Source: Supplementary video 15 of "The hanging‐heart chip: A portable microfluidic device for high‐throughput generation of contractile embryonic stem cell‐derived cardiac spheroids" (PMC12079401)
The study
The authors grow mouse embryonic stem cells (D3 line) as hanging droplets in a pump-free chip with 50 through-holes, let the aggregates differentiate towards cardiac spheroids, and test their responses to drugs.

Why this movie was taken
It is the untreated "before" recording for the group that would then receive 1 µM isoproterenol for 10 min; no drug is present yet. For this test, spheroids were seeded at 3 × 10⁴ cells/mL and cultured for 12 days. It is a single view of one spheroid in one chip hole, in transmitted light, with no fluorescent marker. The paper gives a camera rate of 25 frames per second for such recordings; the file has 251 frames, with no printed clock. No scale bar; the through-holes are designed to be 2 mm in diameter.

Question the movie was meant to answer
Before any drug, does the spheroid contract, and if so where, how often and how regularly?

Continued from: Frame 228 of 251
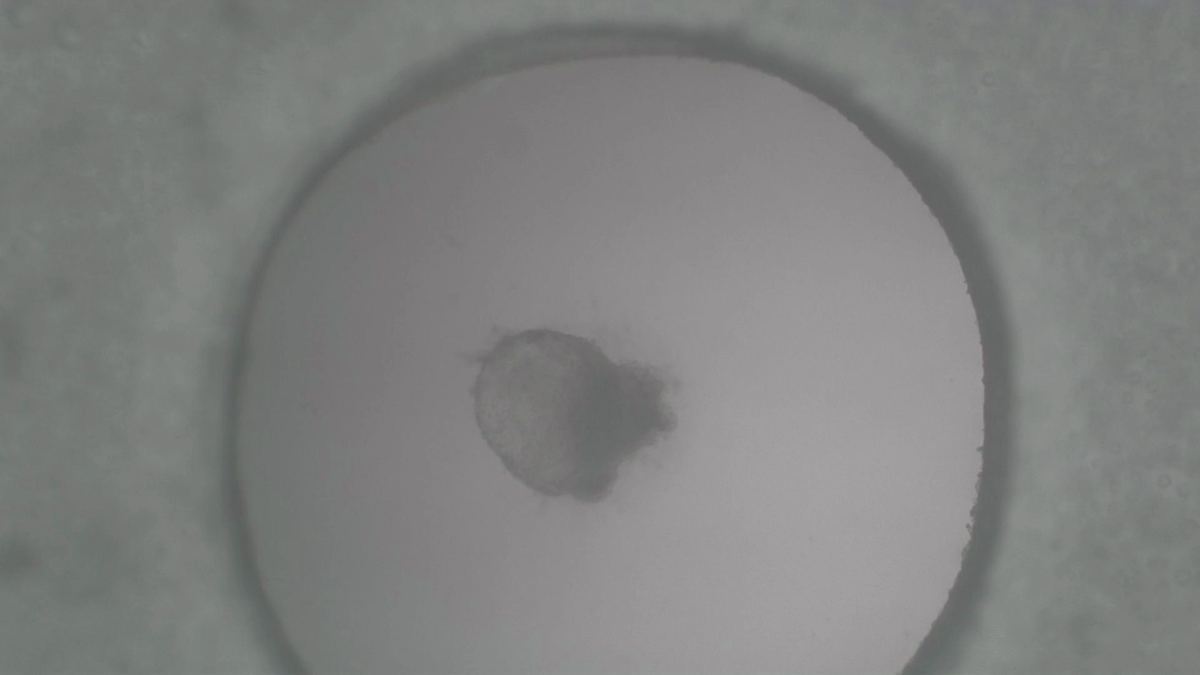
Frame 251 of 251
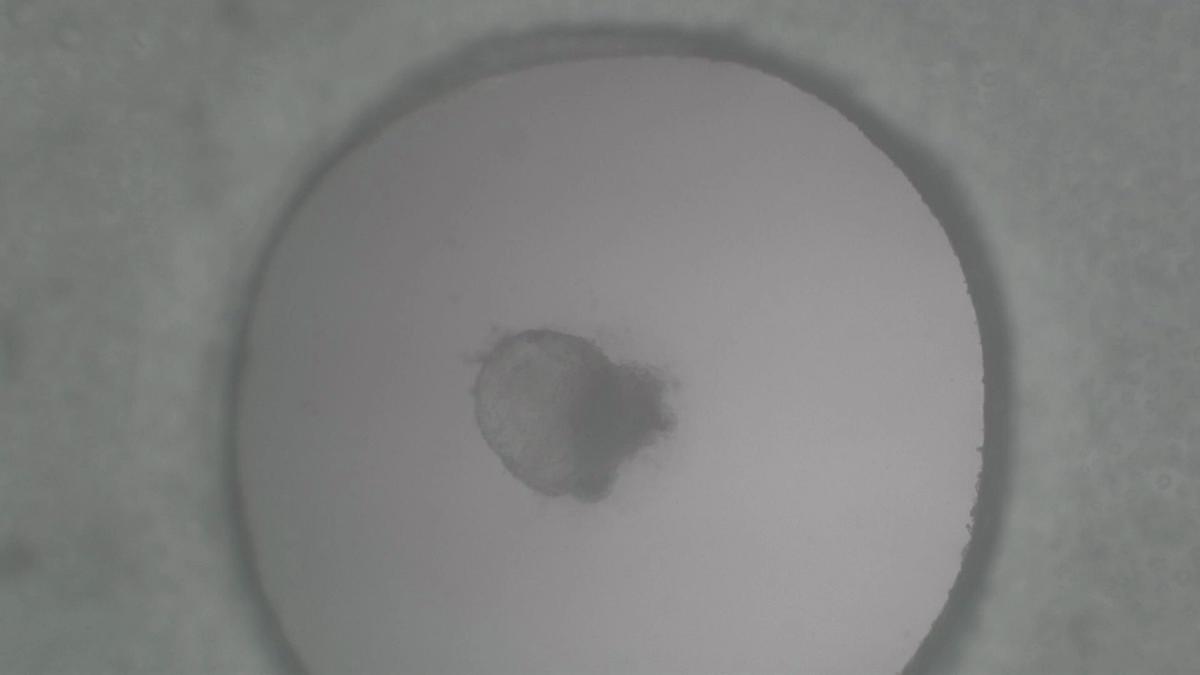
The spheroid ends the recording still beating: it contracts once more around frame 240, and another contraction, begun about frame 250, has the shoulder drawn well in at the last frame. The intervals are 0.46 and 0.47 s.

Across the whole recording the patch starts 22 contractions in about 10 s, one every 0.47 s, or 2.1 per second (about 127 per minute). The intervals vary by only about 2%, part of which is the limit set by the frame spacing. Displacement stays near 3 µm and shows no trend.

The site, rate and regularity can therefore all be read: a small cardiac patch in one shoulder of the dense mass, probably under one dominant pacemaker and coupled by gap junctions. A drug that raises cAMP would have to shorten a cycle in which the muscle already spends about two thirds of the time shortening or relaxing, so faster relaxation would help it keep diastole. Calcium or voltage recording would show where the impulse starts and whether non-moving parts of the mass are also excited.

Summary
The spheroid is a differentiating mouse embryoid body that beats spontaneously throughout the recording. It consists of a translucent lobe, probably an epithelium-walled cyst, joined to a dense mass with a fringe of loose cells. A patch of probable cardiomyocytes in one shoulder of the dense mass, beside the notch with the lobe, pulls its edge inward by about 3 µm, relaxes and rests. Each twitch takes about 0.1 s to shorten and 0.2 s to relax. As the shoulder moves in, the opposite flank of the dense mass bulges out by about 1 µm and a loose cluster beyond the tip swings outward by about 1.5 µm; the lobe's wall moves by less than about half a micrometre. Twenty-two contractions begin in 10 s, 0.45-0.49 s apart, and their size shows no trend. Such regular, repeated shortening at one site fits a dominant pacemaker driving a patch coupled by gap junctions, with calcium cycling that recovers fully between beats. The pacing mechanism itself is not visible.

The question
This movie answers the question. The spheroid contracts, with its largest movement in one shoulder of the dense mass beside the notch. It beats at about 2.1 per second (127 per minute), taking the stated 25 frames per second, and very regularly: intervals vary by about 2%, with no pauses or extra beats. The movement is real tissue shortening, as the hole's wall, the chip and the cell-free medium do not move at this period; the drifting brightness bands have a slower one. The kymograph misses the beat because its line crosses only medium. Muscle too deep in the opaque mass to move an edge would not be counted. Whether this is the rate before any drug rests on the caption (see 4).

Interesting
1. The spheroid is strongly two-sided, with a lobe roughly 0.3–0.45 mm across beside the dense mass, and visible beating is almost confined to a small part of the latter. The cyst may be endoderm-like epithelium (cystic mouse embryoid bodies resemble embryonic endoderm; PMC4454777) acting as a passive load. The asymmetry is clear; the identities are a guess. Staining for cardiac troponin T and endoderm markers, with optical sectioning, would test this.

2. Loose material gathers mainly around the dense mass, with a smaller tuft on the lobe. It could be dying cells from a poorly oxygenated core, or cells that never joined the aggregate. I am fairly sure of the distribution, not the cause. Viability, cleaved caspase-3 and hypoxia stains would help.

3. Loose cells near the beating tissue move with each beat yet return to their places, while a free particle drifts about 13 µm through the medium. They are therefore probably tethered by cell contacts or matrix. My confidence is moderate. Gentle flow or matrix staining would test this.

4. The spheroid in the file captioned "after 0.01 µM isoproterenol" looks like this one turned in its drop: the lobe, bud and beating shoulder all match, and there it beats at about 1.3 per second. The file captioned "after 1 µM" instead shows the spheroid of "before 0.01 µM", at about 0.55 and 1.7 per second respectively. The captions may therefore be shifted, and this movie could be a treated recording, since isoproterenol usually quickens mouse stem-cell-derived cardiomyocytes (in one line, 93 to 124 per minute at 1 µM; PMC4575154). I am fairly confident that the spheroids match, less so about the true order; the original file records would settle it.

